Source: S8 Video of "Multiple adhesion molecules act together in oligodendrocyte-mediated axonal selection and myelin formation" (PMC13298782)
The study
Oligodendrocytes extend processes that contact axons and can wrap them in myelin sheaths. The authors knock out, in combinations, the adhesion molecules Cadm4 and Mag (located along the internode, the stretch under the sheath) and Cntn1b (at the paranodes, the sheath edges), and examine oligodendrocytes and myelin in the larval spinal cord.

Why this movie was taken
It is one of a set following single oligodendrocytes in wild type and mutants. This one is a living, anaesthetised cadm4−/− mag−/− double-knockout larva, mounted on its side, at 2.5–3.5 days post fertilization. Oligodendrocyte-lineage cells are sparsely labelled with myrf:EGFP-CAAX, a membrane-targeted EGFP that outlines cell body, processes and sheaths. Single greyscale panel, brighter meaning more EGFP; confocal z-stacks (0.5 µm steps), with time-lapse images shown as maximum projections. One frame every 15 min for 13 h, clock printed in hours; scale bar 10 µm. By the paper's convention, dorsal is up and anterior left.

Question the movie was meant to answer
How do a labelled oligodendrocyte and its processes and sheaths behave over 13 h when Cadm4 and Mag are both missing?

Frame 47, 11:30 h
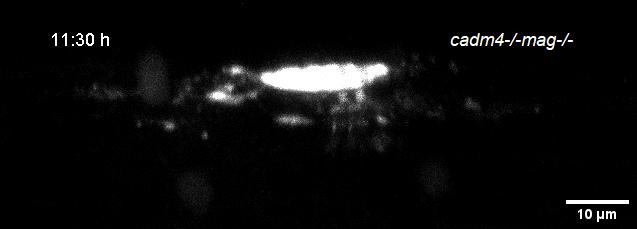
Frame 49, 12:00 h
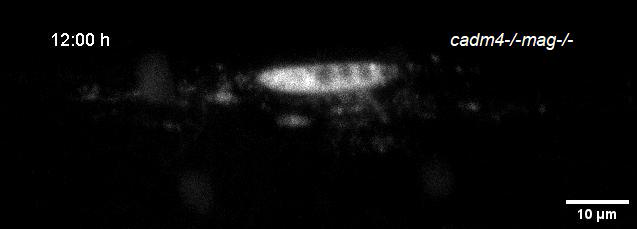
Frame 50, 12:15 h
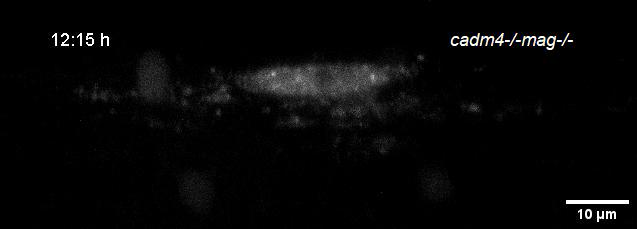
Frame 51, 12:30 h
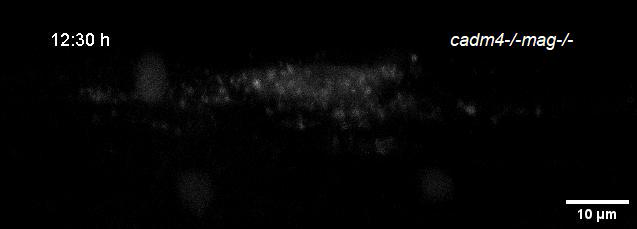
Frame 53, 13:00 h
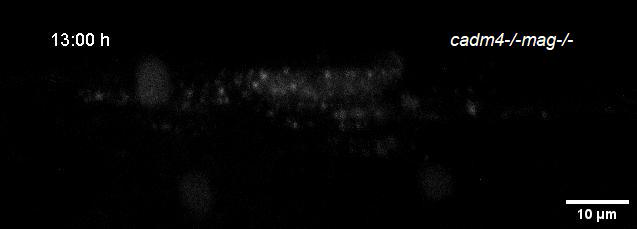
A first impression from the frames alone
Soma and nearby membrane lose EGFP together while detached beads keep theirs. Seen: between 11:45 and 12:15 the soma drops from saturated to a dim spindle. The segment beneath it, the best preserved until then, and the anterior clump fade in the same interval. Beads along the former posterior strand and the neighbouring cells stay nearly as bright. Inference: the fading pieces may still share a continuous membrane or cytoplasm with the soma, whereas the beads had already pinched off and sealed. EGFP loss could therefore map which parts were still connected when the soma ruptured or acidified. Continuity between soma and segment is not resolved.

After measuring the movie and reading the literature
A dying myelin-making cell fades unevenly
As one mutant oligodendrocyte dies, its cell body and several bright nearby fragments lose most of their fluorescence within about 45 minutes while a few faint distant specks keep most of theirs, but other visibly detached pieces fade just as much, so the fading does not reliably show which pieces were still joined to the cell body.

What could not be tested comes first. No movie here can show whether a membrane was continuous, ruptured or acidified: there is one colour, a maximum projection, 15-minute steps, and a soma clipped until 11:45. The test that could be run, whether a visible link to the soma predicts fading, came out against the reader's rule.

A young oligodendrocyte lacking Cadm4 and Mag dies at the end of this movie. The first reader noticed that its soma, the segment below it and an anterior clump lose EGFP together while detached posterior beads keep theirs, and proposed that fading marks what was still attached.

The drop is real. Between 11:30 and 12:30 soma, segment and clump fall to about a fifth, whereas three neighbouring cells stay at 0.9 or more and the posterior bead at 0.72. Bleaching, gain and glare do not explain it.

The sorting is not clean. A lower-left bead group, already separate, fades as deeply and starts one frame before the soma. Among 18 pieces, 6 of 7 with a visible link faded by more than half, but so did 8 of 11 without one. That second figure is an upper estimate because small fixed windows exaggerate loss when beads drift. The posterior beads were the dim remains of a strand that had lost most signal by 10:45.

Some evidence does favour the reader. The segment's curve nearly overlays the soma's. The clump and one bead had visible links and faded, and the posterior beads that stayed had almost none. But the segment's own link had dimmed to 14-15 grey levels before the drop. A neck too thin to see remains possible for that one piece.

My alternative also has a limit. Brighter pieces lost more in the last drop (rho -0.63), yet in the preceding wave the relation reversed (+0.75), so brightness is no general rule either. What remains is ordinary terminal breakdown in waves, first the strands and lastly the soma. The order is seen in one cell; the cause is inferred. The triple-knockout death (S9) is also uneven, with globules surviving inside the soma outline, but cannot test links. The four other movies show no such collapse.

The paper reports the fragmentation and death, and Fig 3A shows this cell at 12:15; Fig 2 covers survivors. Sheath-first damage (PMC5116090) and loss of fluorescent contents from permeabilised cells (PMC8720079) are known. Only the timed sequence in one cell is added.

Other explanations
1. First reader: fading pieces were joined to the soma, kept pieces were sealed. About 0.15 as a general rule; about 0.25 for the segment alone.
FOR: segment and soma curves match. The clump and x380 bead had visible links (34-51 and 38-42 in frames 47-48) and both faded; the posterior beads that stayed had almost none (1-2). Retention tends to be lower with stronger links (rho -0.38, p=0.13).
AGAINST: 8 of 11 unlinked maxima faded; link strength relative to peak has no relation (rho 0.09); link strength is confounded with brightness and soma glare. The segment's own link was only 14-15 just before the drop, from 45 in frame 36, and a blob with 14/8 mostly survived. A neck below detection is not excluded.

2. Quenching by acidification, as sole cause (0.1). FOR: EGFP is pH-sensitive (established). AGAINST: pieces fade at different times. Untested.

3. Phagocyte removal (0.1 for single beads). FOR: bead x205,y135 vanishes between frames 47 and 48. AGAINST: no marker; soma fades in place.

4. Soma glare in the segment ROI (under 0.05). AGAINST: the gap stays 14-20 while the segment falls 71 to 9.

5. Bleaching, gain or focus (under 0.03). AGAINST: neighbours and posterior beads.

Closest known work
PMC5116090 (passages opened), nearest in biology: oligodendrocyte damage in EAE/MS begins at sheaths and reaches the soma later. Same outside-in order; differs in cause and species, and there amputated cells persisted with no death seen.
PMC8720079 (passages opened), nearest in mechanism: loaded fluorescent dextrans leave apoptotic cells as membranes permeabilise, and shed blebs carry dye away. Differs: soluble dextran in cultured L929 cells, not prenylated EGFP in glia.
PMC7525521 (passages opened): single-oligodendrocyte ablation followed every 3-7 days, so no comparison at this time scale.
PMC13298782 (source, passages opened): same cell, same fragmentation.
PMC6100089 and PMC5752838 (abstracts only): GFP loss as viability readout; membrane rupture in cell death.
Left as new: only the 15-min order of fading in one cell, with one matched pair (segment and soma). No paper in 9 searches mapped oligodendrocyte continuity from EGFP loss.

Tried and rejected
- Bleaching, gain, focus: rejected by neighbour cells.
- Soma halo in the segment: rejected by gap measurement.
- Visible link as predictor: not significant, 6 of 7 linked versus 8 of 11 unlinked faded. Few pieces, so a weak effect is not excluded.
- Starting brightness as a general rule: rejected, it reverses in the earlier wave.
- Distance from soma: no clear relation in the last drop (-0.03; 0.41, p=0.09).
- x380 bead as a counterexample to continuity: withdrawn, since it had a visible link.
- S9 link test (Fisher p=0.048): discarded, its unlinked keepers are labelled axon.
- Greedy tracks in a check share or jump between peaks; a check replaces them. A check failed and gave no data.

